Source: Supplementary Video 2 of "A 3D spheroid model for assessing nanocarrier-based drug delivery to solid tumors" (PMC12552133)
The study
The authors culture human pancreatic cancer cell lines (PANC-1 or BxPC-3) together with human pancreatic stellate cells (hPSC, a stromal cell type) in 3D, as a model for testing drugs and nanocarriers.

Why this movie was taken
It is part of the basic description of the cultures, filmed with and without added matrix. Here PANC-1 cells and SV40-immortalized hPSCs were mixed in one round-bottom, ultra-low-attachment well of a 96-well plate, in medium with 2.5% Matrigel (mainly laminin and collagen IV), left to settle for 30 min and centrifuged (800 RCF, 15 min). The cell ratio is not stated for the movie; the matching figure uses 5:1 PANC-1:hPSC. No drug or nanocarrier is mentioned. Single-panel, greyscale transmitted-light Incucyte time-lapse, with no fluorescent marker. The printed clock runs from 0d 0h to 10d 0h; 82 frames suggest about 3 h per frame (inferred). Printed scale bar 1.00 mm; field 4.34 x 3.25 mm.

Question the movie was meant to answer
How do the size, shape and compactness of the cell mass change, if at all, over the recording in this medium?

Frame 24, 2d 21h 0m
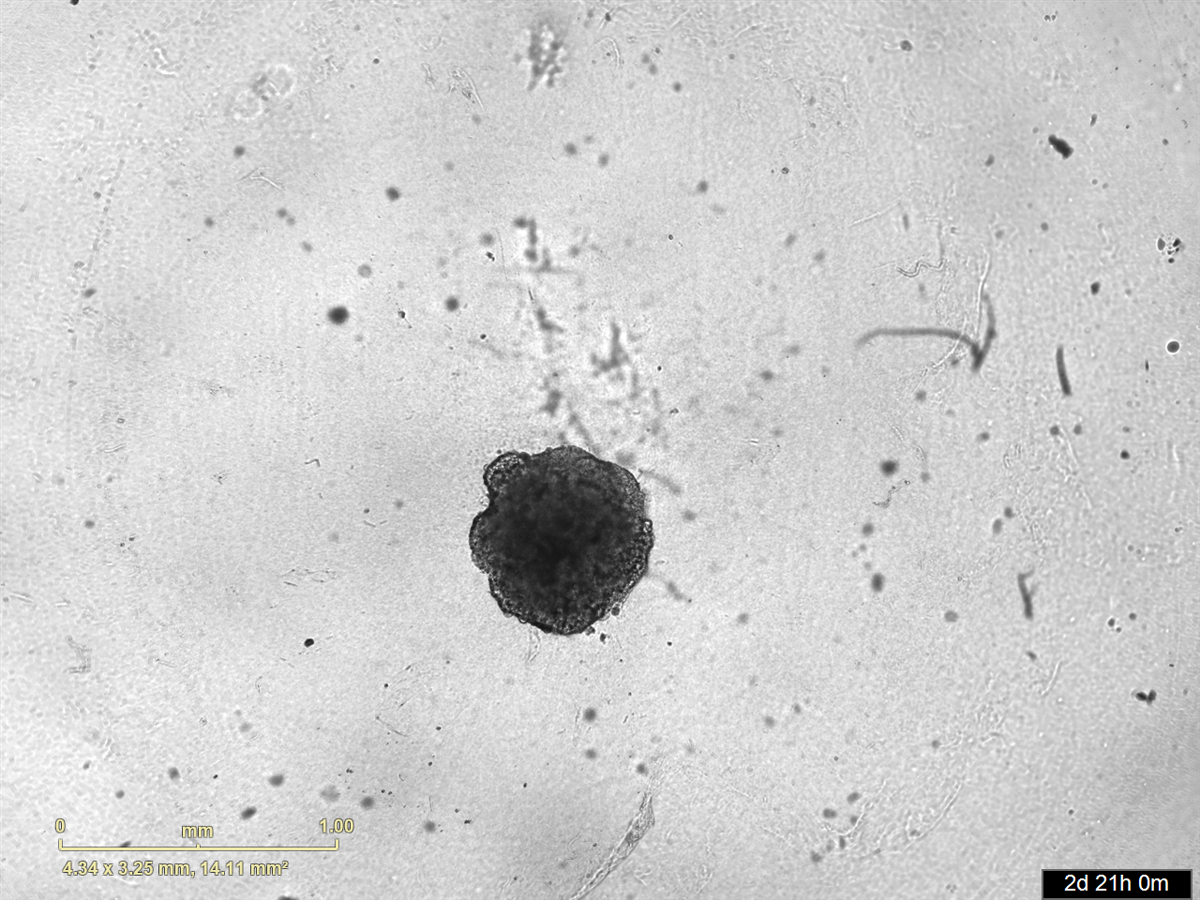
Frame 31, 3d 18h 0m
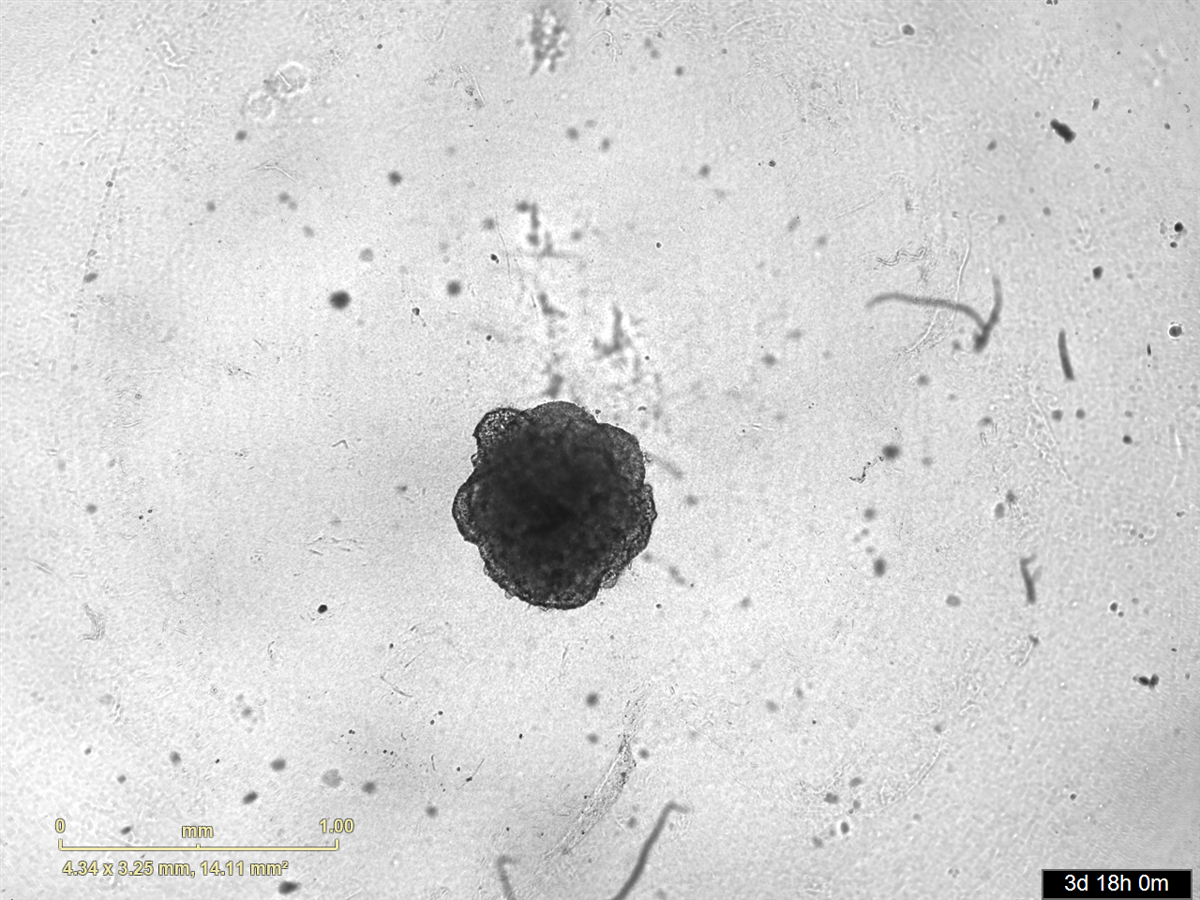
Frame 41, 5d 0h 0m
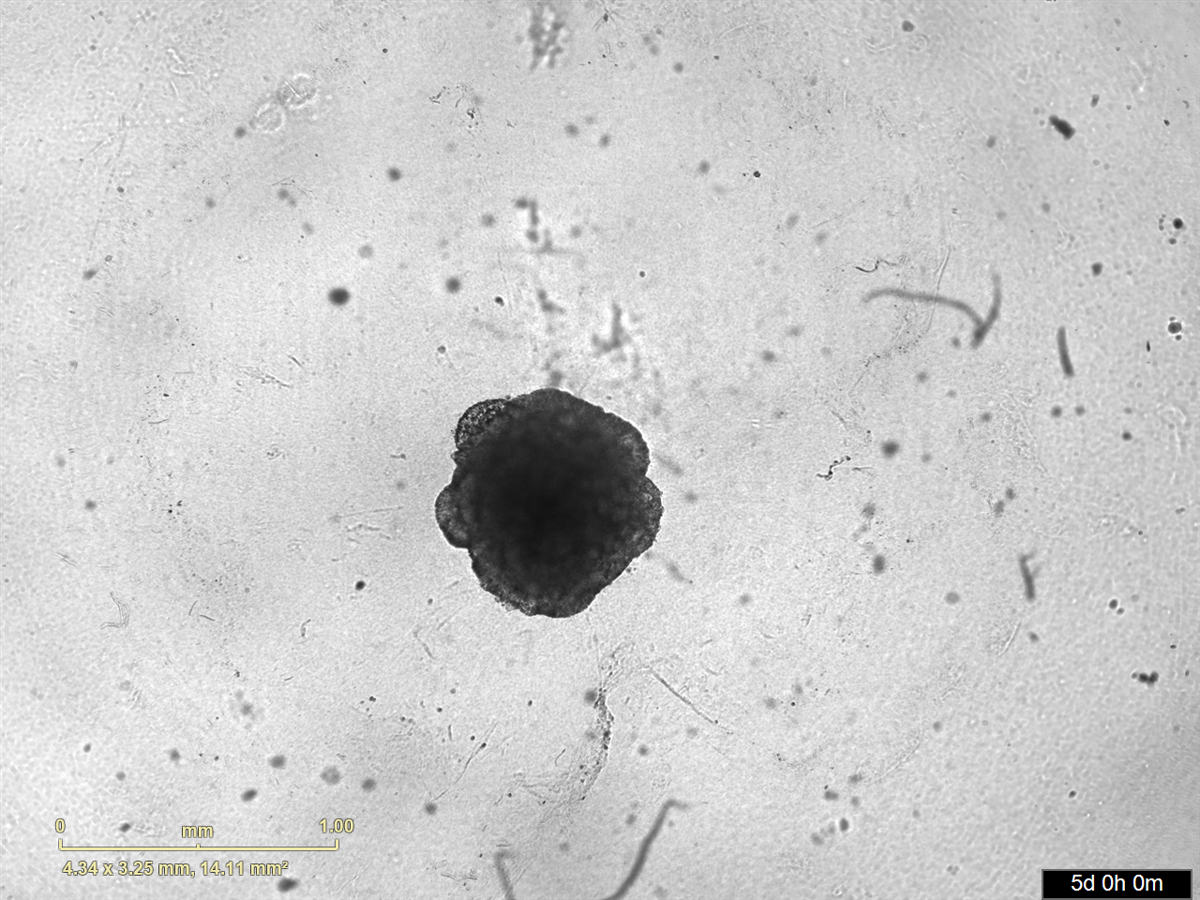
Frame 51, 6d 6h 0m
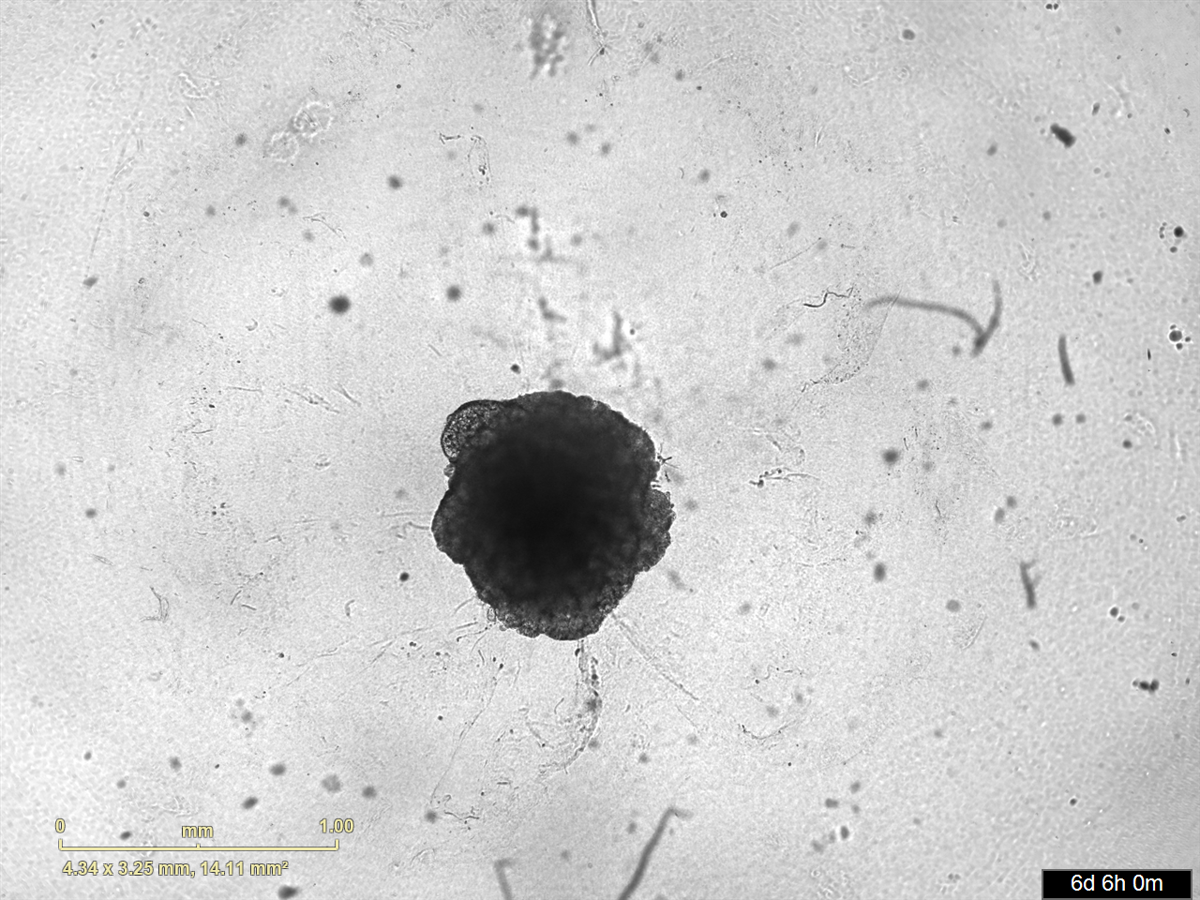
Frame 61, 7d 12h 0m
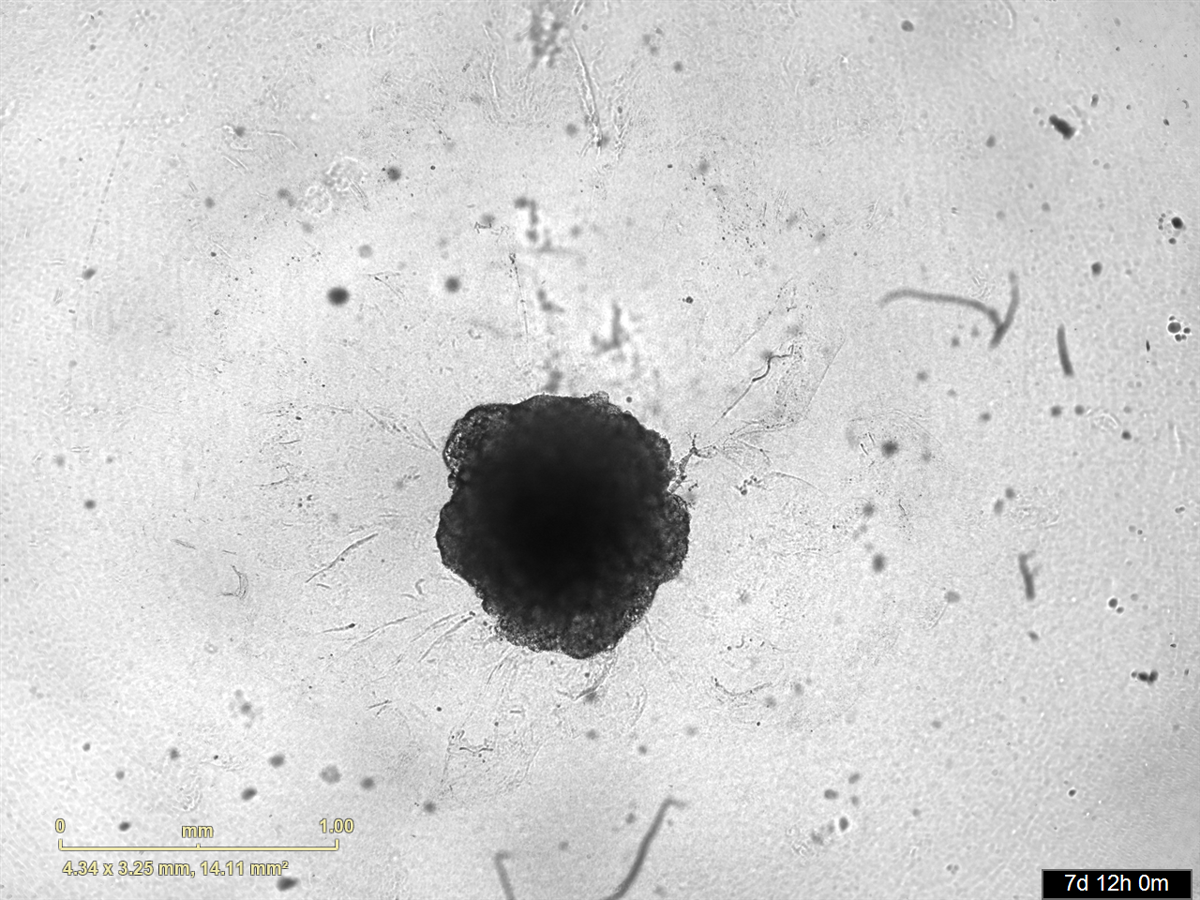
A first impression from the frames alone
A connected film converges on the spheroid for a week and speeds up, at similar speed near and far. Seen: after 2d 21h, fibres and particles move inward from opposite sides, past stationary debris. By the earlier estimates they move at about 2 to 4 µm/h around day 3 and up to 7 to 10 µm/h around day 7, with no clear fall-off over a millimetre. Known: fibroblast-like and carcinoma cells can pull matrix through integrins and actomyosin, but displacement in a matrix anchored at its edges usually decays with distance. Inference: a nearly flat speed profile suggests a thin sheet that slides freely, perhaps released from the well wall, so that a 1 mm spheroid hauls in a much larger area. The acceleration could reflect greater pulling force or progressive detachment of the film. The background does not mention this behaviour. Film sagging down the round bottom, or a new deposit if Matrigel was renewed at the probable medium change near 2d 21h, remain alternatives.

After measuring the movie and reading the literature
Tumour spheroid reels in surrounding gel film unevenly
In one filmed well, a thin film of what is probably dilute gel moves inward towards a ball of pancreatic cancer and stromal cells for a week, at first more slowly with distance, until around day 6 two of four sides double their speed and slide in at nearly the same speed near and far.

No cell-free, fixed or inhibited well exists for this experiment, and the film's edge is out of view. What moves the film is therefore inferred; how it moves is measured, in one well.

The fine fibres and specks do travel inward. With frames aligned on plate debris that shifts by no more than about 1 px in 138 h, 99-100% of accepted patches outside the margin zone head for the spheroid in 12 of 12 time bins, out to about 2.3 mm. The measurement recovers artificial flat and 1/r fields, but with nothing injected it returns spurious speeds up to about 1 µm/h. The slow motion before day 2.75, 1-2 µm/h, therefore lies partly near the floor.

The reader's flat profile is half right. Early, speed falls with distance in 4 of 4 sectors: 4.05 µm/h near the margin against 2.24 far out. All four sectors accelerate to about day 5. Between days 5.6 and 6.6 the left and upper sectors double to 11.7 µm/h at 1.0-1.5 mm and become nearly, not perfectly, level with distance, while the right and lower sectors slow slightly. The centroid then shifts about 150 µm away from the fast side, though uneven growth could contribute.

I read this as cells reeling in a Matrigel film (about 75%) that then loses its hold on one side (about 50%). BxPC-3 cells in Matrigel gather folds and cables within hours and are dragged off centre, which favours traction over sagging. Several measurements cut the other way. BxPC-3 and A549 films move faster farther out, late BxPC-3 shows no coherent inflow, and the right and lower sectors pick up again by day 9.1. Settling or shrinkage may contribute. The matrix-free PANC-1 well shows no inflow beyond 400 µm, but only 46-61 of 219 windows were usable, so lack of texture may explain it. Long-range transmission in a stiffening sheet, with slopes near -0.2 in collagen, could give a shallow profile but not easily a one-sided doubling.

Source passages, Fig. 2, Figs S1-S2 and supplement text do not report film motion; Fig. 6 and Fig. S3 were not opened. The basic phenomenon is known: MDA-MB-231 spheroids in low-attachment wells draw EHS-derived matrix inward at mean speeds of 2.9 or 47.1 µm/h, beyond 500 µm and unevenly by region. What remains is the one-sided switch, in 1 of 1 well tested for it. A cell-free well, myosin inhibition and imaging of the edge would decide.

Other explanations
1) Passive sagging, settling or shrinkage of the film as main cause, about 20%. For: A549 + Matrigel moves inward slowly, faster farther out (0.41 near, 1.14 µm/h far, frames 13-22) and slowing with time; main frames 7-14 also show no decay (1.24 to 1.59). Against: in the main well after frame 30 speed decays outward and rises for days; BxPC-3 film gathers on an off-centre mass. The decisive cell-free well does not exist.
2) Rising force with long-range transmission in a stiffening or wrinkling sheet, without release, about 35% for the speed-up. For: to d 5.1 all four sectors accelerate together; collagen slopes approach about -0.2 at high pressure. Against: one-sided doubling while the opposite side slows slightly.
3) New deposit near d 2.75, below 10%. For: debris vanishes and a fibre appears between frames 23 and 24. Against: inward motion in 202 of 241 windows at frames 15-23; Methods passages read mention no renewal.
4) Drift, focus or scale change: excluded for frames 31-77 by static debris.
5) Outward invasion mistaken for fibres: the tracked texture moves inward; individual cells among the fibres cannot be excluded without a marker.

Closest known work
Nearest: PMC13768457 (passages opened). MDA-MB-231 spheroids in ULA round-bottom 96-well plates with EHS-derived ECM. Same: landmark tracking shows sustained inward ECM motion beyond 500 µm, mean 2.9 µm/h with invasion matrix and 47.1 µm/h with formation ECM alone, with regional timing differences tied to protrusions. Differs: breast monoculture, about 54-h recordings; no radial speed profile or one-sided release in the passages read.
PMC7192581 (passages opened): spheroid contraction of collagen, slope -2 at low pressure approaching about -0.2 at high pressure; thick 3D gel, cumulative displacement.
Not opened, search results only: PMC11069407, PMC4791242, PMC4896628, PMC4773852, PMC6567511.
Left as new: the switch, in one well, from a decaying field to near-uniform, doubled speed on two of four sides.

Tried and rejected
Registration failed or hit its ±12 px limit and once returned nothing; replaced in a check. First PIV clipped at 10.4 µm/h and gave NaN medians; replaced by a 6-h lag with ±36 px. Convergence-centre fits lie about 50-210 µm from the centroid to d 8.1, then wander to about 530 µm by d 9.1 as windows are lost; they do not separate spheroid from well centre. BxPC-3 matrix-free (viewed, registered) and A549 matrix-free (opened only) were not run through PIV. Sector analysis was not run on the other wells. A search for gel peeling found nothing relevant.

